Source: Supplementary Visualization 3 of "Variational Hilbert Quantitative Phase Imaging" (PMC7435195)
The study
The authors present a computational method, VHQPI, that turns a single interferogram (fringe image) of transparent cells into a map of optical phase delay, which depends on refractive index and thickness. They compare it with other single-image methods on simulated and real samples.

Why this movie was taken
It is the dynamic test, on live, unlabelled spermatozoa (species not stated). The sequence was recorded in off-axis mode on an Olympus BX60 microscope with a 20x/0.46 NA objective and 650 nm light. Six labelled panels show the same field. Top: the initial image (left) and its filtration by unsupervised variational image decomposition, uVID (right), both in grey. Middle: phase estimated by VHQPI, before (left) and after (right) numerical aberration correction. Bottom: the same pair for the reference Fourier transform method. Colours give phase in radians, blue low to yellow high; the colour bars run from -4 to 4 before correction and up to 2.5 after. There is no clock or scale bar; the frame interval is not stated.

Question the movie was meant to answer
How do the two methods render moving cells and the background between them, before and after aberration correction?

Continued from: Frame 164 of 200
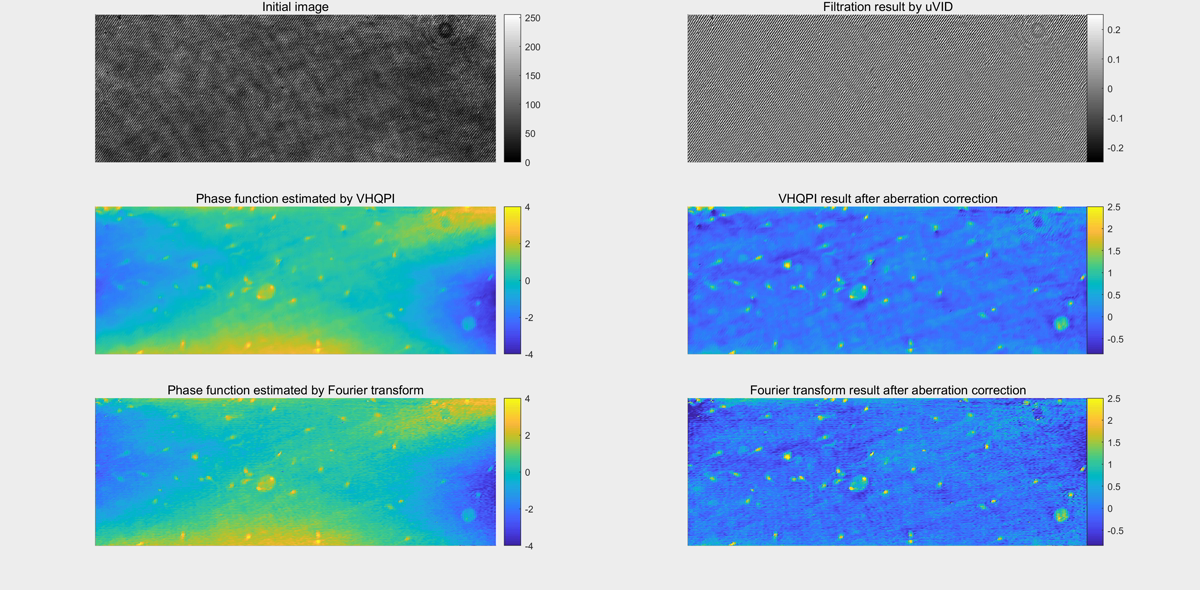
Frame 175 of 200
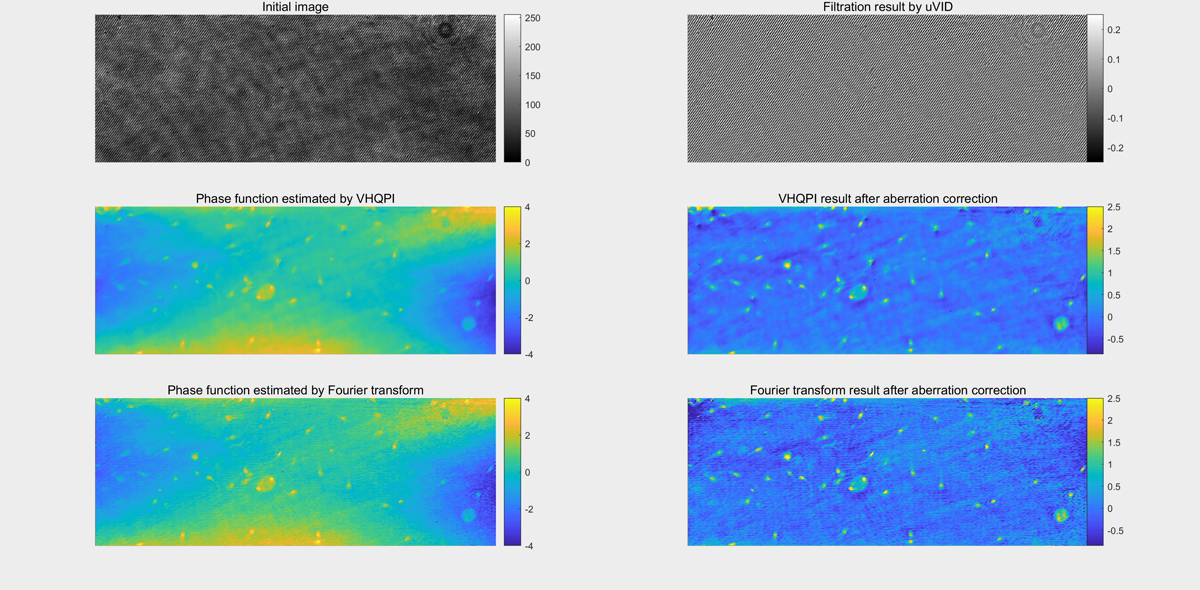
Five sperm are now swimming at once, each on its own course. The newcomer from the border near the elongated head is the fastest here, covering about 1.5 head-lengths; the other newcomer and the cell that slipped past the held head each cover a little over one, the sperm from the second round body about 0.9, and the curving one about 0.6. Their directions differ widely while the inactive heads among them stay put, so each is driven by its own flagellum.

The differences in speed and path are probably differences between cells in beat amplitude, frequency and symmetry, but the resolution shows too little of the tails to measure waveforms. Depth may contribute, since drag rises close to the glass.

The elongated head near the large body remains weak beside a dip in VHQPI but compact in the Fourier map, so I still see no evidence that the cell lost material. Both round bodies keep their outlines and dense patches.

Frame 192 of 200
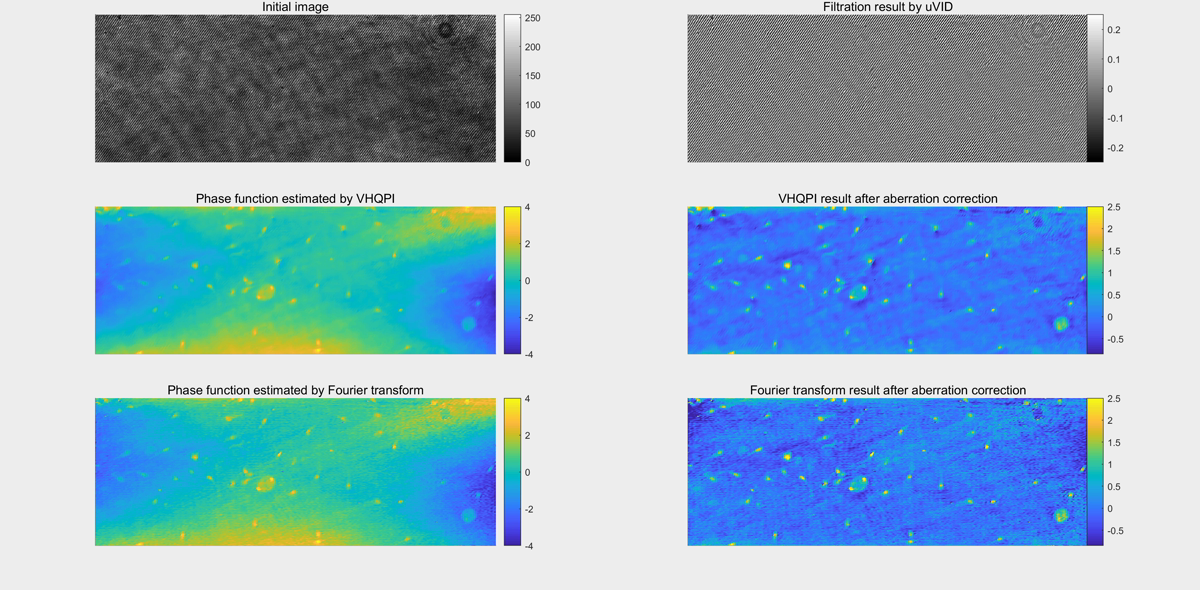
All five swimmers keep going, by about 0.8 to 1.4 head-lengths, and the attached cells that rock go on rocking. This mixture bears on why most of the population is still. General cooling or ATP depletion should slow dynein in every cell, so it cannot by itself explain active swimmers beside motionless neighbours in the same fluid. Attachment explains the rocking cells. For the heads that neither travel nor rock, firmer adhesion or inactive, possibly dead, cells both remain possible. In unsorted semen a mixture of progressive, non-progressive and immotile sperm is normal, although the preparation is not stated here. Sperm often stick to glass in protein-poor medium: lowering albumin was used to tether human sperm by the head (PMC5680276).

The VHQPI dip beside the elongated head deepens, and the head's own peak there strengthens too, while the Fourier map keeps it compact without a matching dip. Both round bodies keep their outlines and dense patches, with no visible crawling or swelling.

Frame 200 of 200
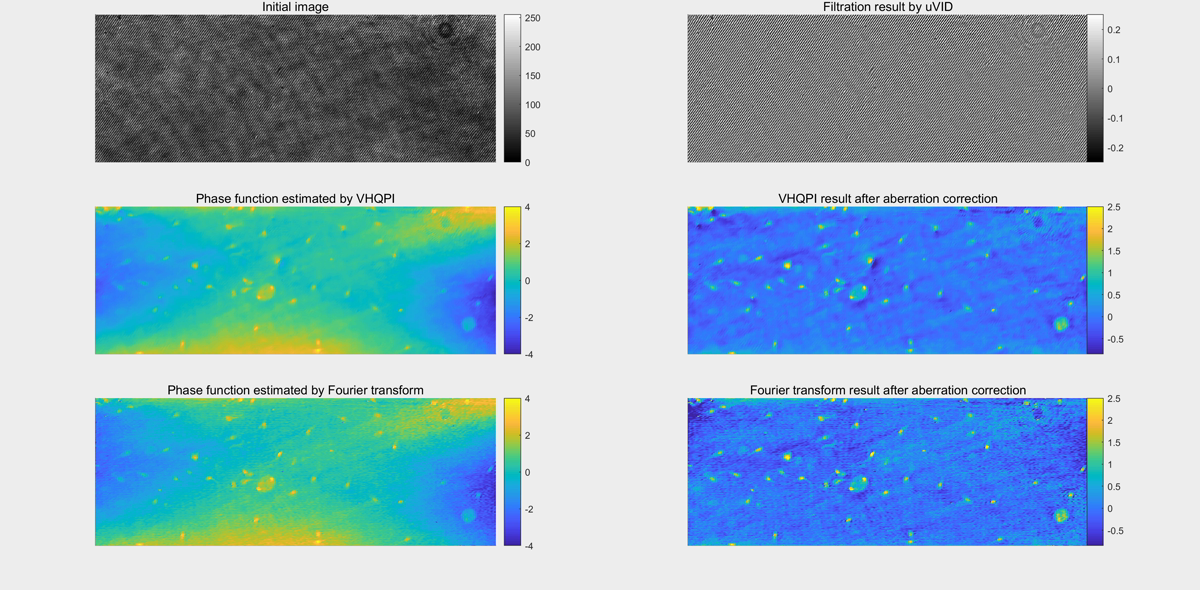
The sperm end the movie as a mixed population: five free swimmers still advancing by about 0.4 to 0.7 head-lengths in these last frames, a handful of held cells that rock, and a majority that neither travels nor rocks. Over the whole movie the sperm from the second round body has covered about 17 head-lengths and the one from the large round body about 14, both on nearly straight average paths. The slower one has covered about 10 while turning through roughly 140 degrees. Each gains about 0.7 to 1 head-length per full side-to-side swing, which ties progress to the beat whatever the frame interval.

The elongated head keeps a compact Fourier peak while the VHQPI dip beside it deepens, so the cell itself probably did not change. Both round bodies keep their outlines and dense patches.

Both methods place the swimmers in the same positions throughout. VHQPI gives a smoother background but adds local dips, whereas the Fourier map is grainier without them. The sequence is therefore a real test of following moving cells.

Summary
Sperm are compact, DNA-packed heads driven by flagella, in which dynein bends the axoneme using ATP. Here the dense heads appear as phase peaks, and the flagella only as faint trailing streaks. Three groups share the field. Four sperm swim from frame 1, and one of these leaves at about frame 92; two more enter across the borders at about frames 120 and 141. The longest runs cover about 14 and 17 head-lengths on nearly straight average paths, and one slower sperm turns through about 140 degrees. Their heads swing side to side once every 10 to 15 frames and gain about 0.7 to 1 head-length per swing, as expected of flagellar propulsion.

At least five held heads rock in place, typically every 18 to 26 frames, so they are attached but beating. Most of the roughly forty heads neither travel nor rock and may be firmly stuck, immotile or dead. One swimmer passes close to a held head, which then turns on its attachment (about frames 112 to 136), and slips past another without dislodging it (about frames 142 to 164). Both round bodies persist without visible spreading or swelling.

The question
The movie answers much of this. Both methods follow the swimmers along the same paths, agreeing to within about a twentieth of a head-length, and correction removes the broad background curvature that competes with the cells' phase. VHQPI gives the smoother background, with a spread of about 0.11 radian against 0.16 for Fourier in a cell-free patch, and renders the moving heads' peaks 15 to 20% lower. It also adds dips beside some heads, notably the elongated one near the large body (strong at the start, absent from about frames 31 to 143, then returning); the Fourier map has no matching dips. With no independent phase measurement, accuracy cannot be judged.

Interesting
First, swimmers, rocking cells and still cells coexist in one fluid. Adhesion explains the rocking cells; still cells may be more firmly stuck or inactive. I am confident of the three behaviours, less so of the cause of stillness. A viability dye and protein-coated glass would separate the possibilities.

Second, one swimmer keeps curving while others run straight. An asymmetric beat is the likely reason, since asymmetric beating without rolling gives circular paths in mouse sperm (PMC4354980). Higher-magnification imaging of the tails with a known frame interval would test it. Held heads rock more slowly than free heads swing, perhaps through drag at the tether; releasing held cells would test that.

Third, two large round bodies lie among the sperm, one with peaks on its rim and the other with two persistent inner patches. They may be leukocytes, with sperm attached to one and a lobed nucleus in the other, or immature germ cells. The structures seem real, but their identity is a guess. If the movie lasts only about a second, as the beat suggests, their stillness says little. DNA staining with CD45 or peroxidase labelling, plus focal sectioning, would test it.

